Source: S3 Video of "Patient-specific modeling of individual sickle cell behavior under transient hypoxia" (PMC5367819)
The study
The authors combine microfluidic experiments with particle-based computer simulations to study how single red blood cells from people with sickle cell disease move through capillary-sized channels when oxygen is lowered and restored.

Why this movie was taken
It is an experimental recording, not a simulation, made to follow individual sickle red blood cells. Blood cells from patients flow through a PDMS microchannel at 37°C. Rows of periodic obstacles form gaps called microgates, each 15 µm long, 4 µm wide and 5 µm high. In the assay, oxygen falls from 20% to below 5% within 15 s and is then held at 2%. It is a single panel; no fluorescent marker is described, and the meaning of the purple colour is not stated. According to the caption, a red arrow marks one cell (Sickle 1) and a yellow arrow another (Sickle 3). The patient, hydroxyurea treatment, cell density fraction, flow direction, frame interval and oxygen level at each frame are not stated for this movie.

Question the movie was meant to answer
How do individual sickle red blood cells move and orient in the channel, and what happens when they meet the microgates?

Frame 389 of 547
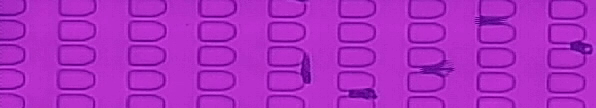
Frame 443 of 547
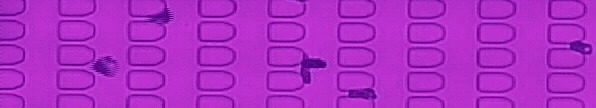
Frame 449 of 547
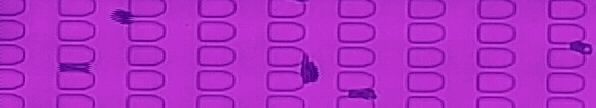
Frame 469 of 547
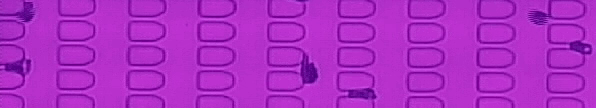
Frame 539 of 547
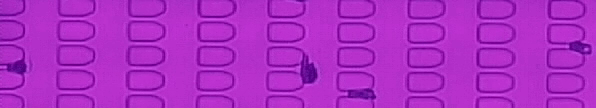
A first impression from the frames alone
A pliable cell slows gate by gate before it is captured. Seen: the cell lengthens its transit from about ten to 12–13 frames per column, and its time inside a gate rises from about four to nearly six and then seven frames before it stalls. Early compact cells took about four in the same columns. Knowledge: sickle haemoglobin can polymerise after a delay once deoxygenated. Inference: the cell may be stiffening in transit, so gate dwell would be a single-cell readout of polymerisation before any sickled shape appears.

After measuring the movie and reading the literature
A cell slows in gates before being caught
One red blood cell from a sickle cell patient passed five narrow gates in about four frames each, took six to seven frames in each of the next three, and then stuck in the ninth; why it slowed was not measured.

The deciding tests, stiffness, oxygen at the cell and a tracer in the last columns, cannot be run on this footage, and the nearest thing to a control, a neighbouring cell, partly went against the proposed cause. What stands is one cell's record.

Sickle cells must fold to pass a 4-micrometre gate. If haemoglobin polymerises on the way, gates should cost more time while open flow changes little. The cell entering at frame 365 took 4.1, 4.0, 5.0, 3.8 and 4.1 frames in five gates, then 5.9, 5.8 and 7.2, and lodged in the last column by about frame 463-465. Four early compact cells averaged 3.7-4.1 in those three columns, never above 4.5. Odd and even frames agree, so interlacing is not the cause.

Its last three gates were 50% longer while the two complete gaps between them were 3% longer; none of the other four long-tracked compact cells did this (1 of 5). It also shortened in the gate, 35 to 31 pixels. This fits lost deformability.

Several measurements cut the other way. The first long interval is a gap, the detour around a trapped cell. The final gap, left out of the 3%, was already slow: 3.6 pixels per frame against 4.9-7.1 in other cells. The upper neighbour slowed at the same time, equally in gates and gaps, and escaped. The outline was notched by frame 376 and the least convex of five cells, so dwell did not precede every visible sign. Trend statistics are weak.

Other movies do not repeat the selectivity (0 of 2). In S7 a cell slowed in gate and gap alike, then stuck. In S4 a cell slowed but left the view. Across the three movies, 2 of 6 held cells clearly slowed first.

Matching stalls to Fig 3c by eye places the event at about 37-40 s, on the low-oxygen plateau; this fits delayed sickling but is inferred. I give in-transit loss of deformability about 0.45, with local flow, pre-existing stiffness and contact history as live rivals.

The paper reports trapping of stiffened cells and models stiffening, but Figs 2-4 show velocities, trajectories and paths, not dwell per gate. Figs 1, 5 and 6 were checked by caption only and S1 Text was unavailable. The nearest opened work, PMC7299978, reports longer transit of sickle cells through restrictions and proposes consecutive ones. What remains new is this single gate-by-gate record: a new case of a known kind.

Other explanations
1. Local or late flow decline (about 0.2 as main cause). For: the upper cell slowed at the same time, +24% in gates and +23% in gaps; the target's final gap was slow (3.6 px/frame) and a top-row cell crossed two gaps at 3.9-4.1 px/frame at frames 499-508. Against: excluding the final gap, mid-gap speed fell only 5% in the target and 3% in the upper cell, while early cells 2 and 5 changed by -15% and +20%; that top-row cell covered the stretch near column 4 overall faster than an earlier one, about 84 px in 12 frames at frames 499-511 against 80 px in 15 at frames 330-345. No tracer in the last columns at frames 425-460, so not excluded.

2. Stiff or partly sickled from entry, with slowing set by orientation or folding (about 0.2). For: notched, low-solidity outline from the start; one early gate of 5.0 frames. Against: four of the first five gates were within the early controls' range.

3. Contact or path history (about 0.12). The step follows a detour round trapped Sickle 3 at about frames 404-415, and the first long interval is that detour gap. Damage, stickiness, mechanical fatigue or debris in those gates are not separated.

4. Tracking or interlacing artefact (below 0.05). Even and odd frames agree and the same method reads early cells as near constant.

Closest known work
Nearest opened: PMC7299978 (passages). Same: sickle cell disease red cells take longer through capillary-sized restrictions than healthy cells, and monitoring consecutive restrictions is proposed. Differs: populations, no within-cell change during hypoxia in the passages read. Left as new: the gate-by-gate record of one cell slowing before capture.

PMC5367819 (source, opened): same assay and the general idea that sickled cells stiffen and lodge; no per-gate dwell.

PMC11008125 (opened, passages): sickling kinetics from cell shape, delay time against transit time; not gate dwell.

PMC7982466 (opened, passages; review): describes Du et al. 2015, the parent micropillar assay with delay time and capillary obstruction. Du et al. was not found in searches and not read, so it could contain a similar record.

PMC9452903 and PMC9963977 (search openings only): retention of abnormal or hypoxic red cells in narrow gaps or slits.

PMC6190292 (search opening only): red cells held in a constriction darken and shorten over minutes, a mechanical-load alternative.

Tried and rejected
Darkness as a separate stiffening sign: rejected; 95th-percentile darkness rose 77 to 92 in the target but 71 to 89 and 81 to 91 in early cells 0 and 2, a position effect. Static narrow gates in the last columns: unlikely, earlier cells in the same row passed normally. Slowing before every capture: rejected, 2 of 6. Gate-selective repeat in S7 or S4: not found, 0 of 2. Monotonic trend statistics: not decisive. Field-wide flow decline: not supported but not excluded in the last columns.

